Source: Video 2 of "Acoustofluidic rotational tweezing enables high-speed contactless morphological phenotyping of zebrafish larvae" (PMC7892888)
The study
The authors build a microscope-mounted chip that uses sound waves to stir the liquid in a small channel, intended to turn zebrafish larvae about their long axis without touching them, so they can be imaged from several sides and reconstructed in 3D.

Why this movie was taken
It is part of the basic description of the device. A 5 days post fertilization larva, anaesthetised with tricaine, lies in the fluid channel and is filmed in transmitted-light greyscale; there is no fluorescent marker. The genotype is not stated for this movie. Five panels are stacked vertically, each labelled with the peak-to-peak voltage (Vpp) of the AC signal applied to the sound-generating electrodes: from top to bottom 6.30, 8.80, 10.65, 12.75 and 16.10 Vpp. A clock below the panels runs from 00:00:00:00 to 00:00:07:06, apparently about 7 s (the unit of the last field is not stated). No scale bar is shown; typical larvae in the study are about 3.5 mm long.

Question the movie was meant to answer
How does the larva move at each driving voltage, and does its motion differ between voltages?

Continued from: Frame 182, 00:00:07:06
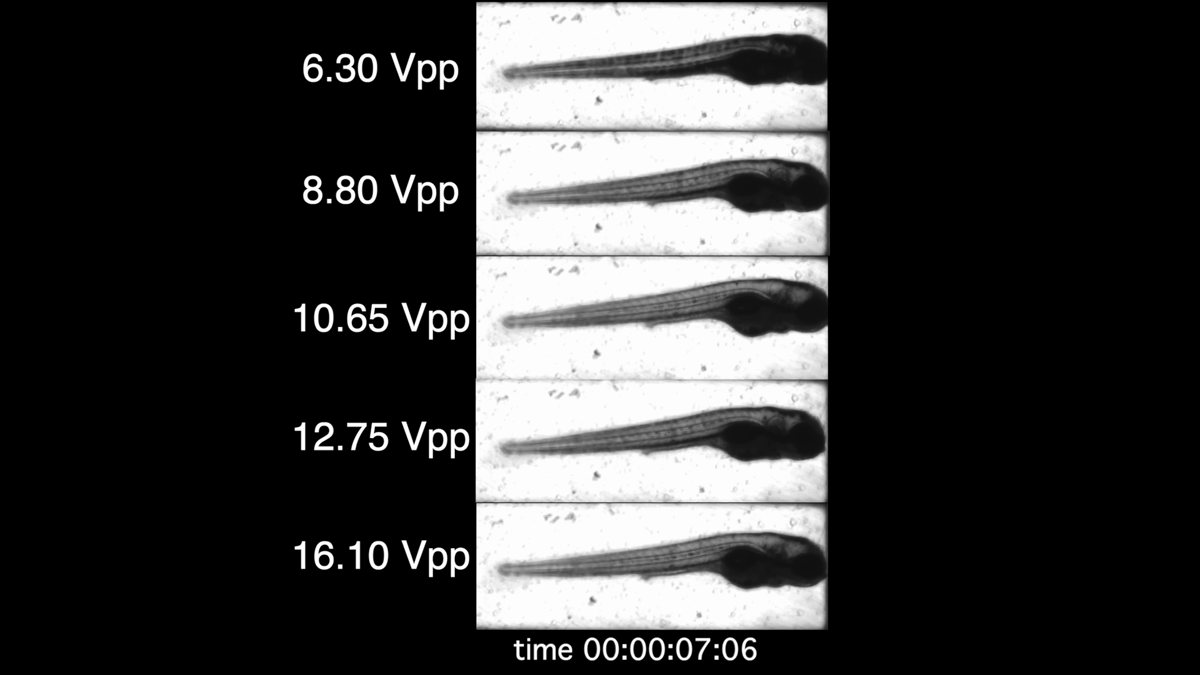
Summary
The 5-day-old larva behaves as a passive body: tricaine should silence its neurons' sodium channels and so its motor commands, although muscle itself stays excitable at standard doses (PMC4121177), and sound-driven streaming then probably applies viscous torque about its head-tail axis. From nearly the same side view at 00:00, the larva rolls in all five runs, most likely always one way: through a probable back view, the opposite flank, a probable belly view and back to the starting flank. Taking a tick as 1/25 s and playback as real time, a turn lasts about 0.57 s at 16.10 Vpp, 0.9 s at 12.75, 1.8 s at 10.65, 2.5 s at 8.80 and 3.6-4.0 s at 6.30. At the three lower voltages the roll is uneven, with the half turn through the belly view taking longer than the half through the back view. The straight trunk swings by roughly 7-11 degrees with each turn, at every voltage. The four faster larvae stop after about two turns, probably because their last frames are held (from about 01:04 at 16.10 Vpp). The 6.30 Vpp larva is just short of two turns at 07:06 and completes the second at about 07:15. No swimming bends appear.

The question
The movie answers clearly that the larva rolls about its long axis at every voltage, and that higher voltage mainly makes it roll faster. At 00:17, 16.10 Vpp is already in its second turn and 12.75 is near the belly view, while 6.30 is only approaching its first back view. At 03:01, 6.30 Vpp first reaches the belly view. The path and the slant are shared. It answers only partly how speed depends on voltage: the 6.3- to 7-fold range matches voltage squared (6.5-fold), but neighbouring steps do not all do so, especially the twofold gap between 10.65 and 12.75 Vpp (1.43-fold expected). The clips show no speeding up at their start, so they say nothing about how quickly the flow builds. With one run per voltage and no direct view of the flow, neither the law nor the absolute direction is established.

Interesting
1. Weak drive makes the roll lopsided. The belly-side half takes about 58 ticks against 43 at 6.30 Vpp, 34 against 28 at 8.80 and 27 against 20 at 10.65, but the halves are nearly equal at 12.75 and 16.10. A gravity and buoyancy torque that opposes the drive on one side is the likeliest cause. In the study's companion recording, a larva with the sound off drifts past the opposite flank and rests between it and the belly view. In larval zebrafish, mass and volume centres lie close together near the swim bladder (PMC10006170), so the torque should be small and matter only when drive is weak. The asymmetry is clear, the cause moderately supported. Compare larvae with and without inflated swim bladders, match fluid density, and track roll angle against measured flow.

2. One pectoral fin stands out more, on opposite edges in back and belly views (8.80 and 12.75 Vpp at 00:17). Because rolling swaps the edges, this is probably the same fin, held open by asymmetric posture or damage rather than by flow on one side of the channel. Confidence is moderate, since projection changes with angle. Image both fins, reverse the roll and test other larvae.

3. The body yaws most at or just beyond the belly view, in all five runs, without bending. The swing does not grow with voltage, so it is probably geometric: a nearly rigid body whose long axis is inclined a few degrees to its roll axis sweeps out a narrow cone. A local flow pattern is an alternative. The recurrence is well supported, the cause is not. Reverse the larva in the channel, or use a rigid cast of its shape.

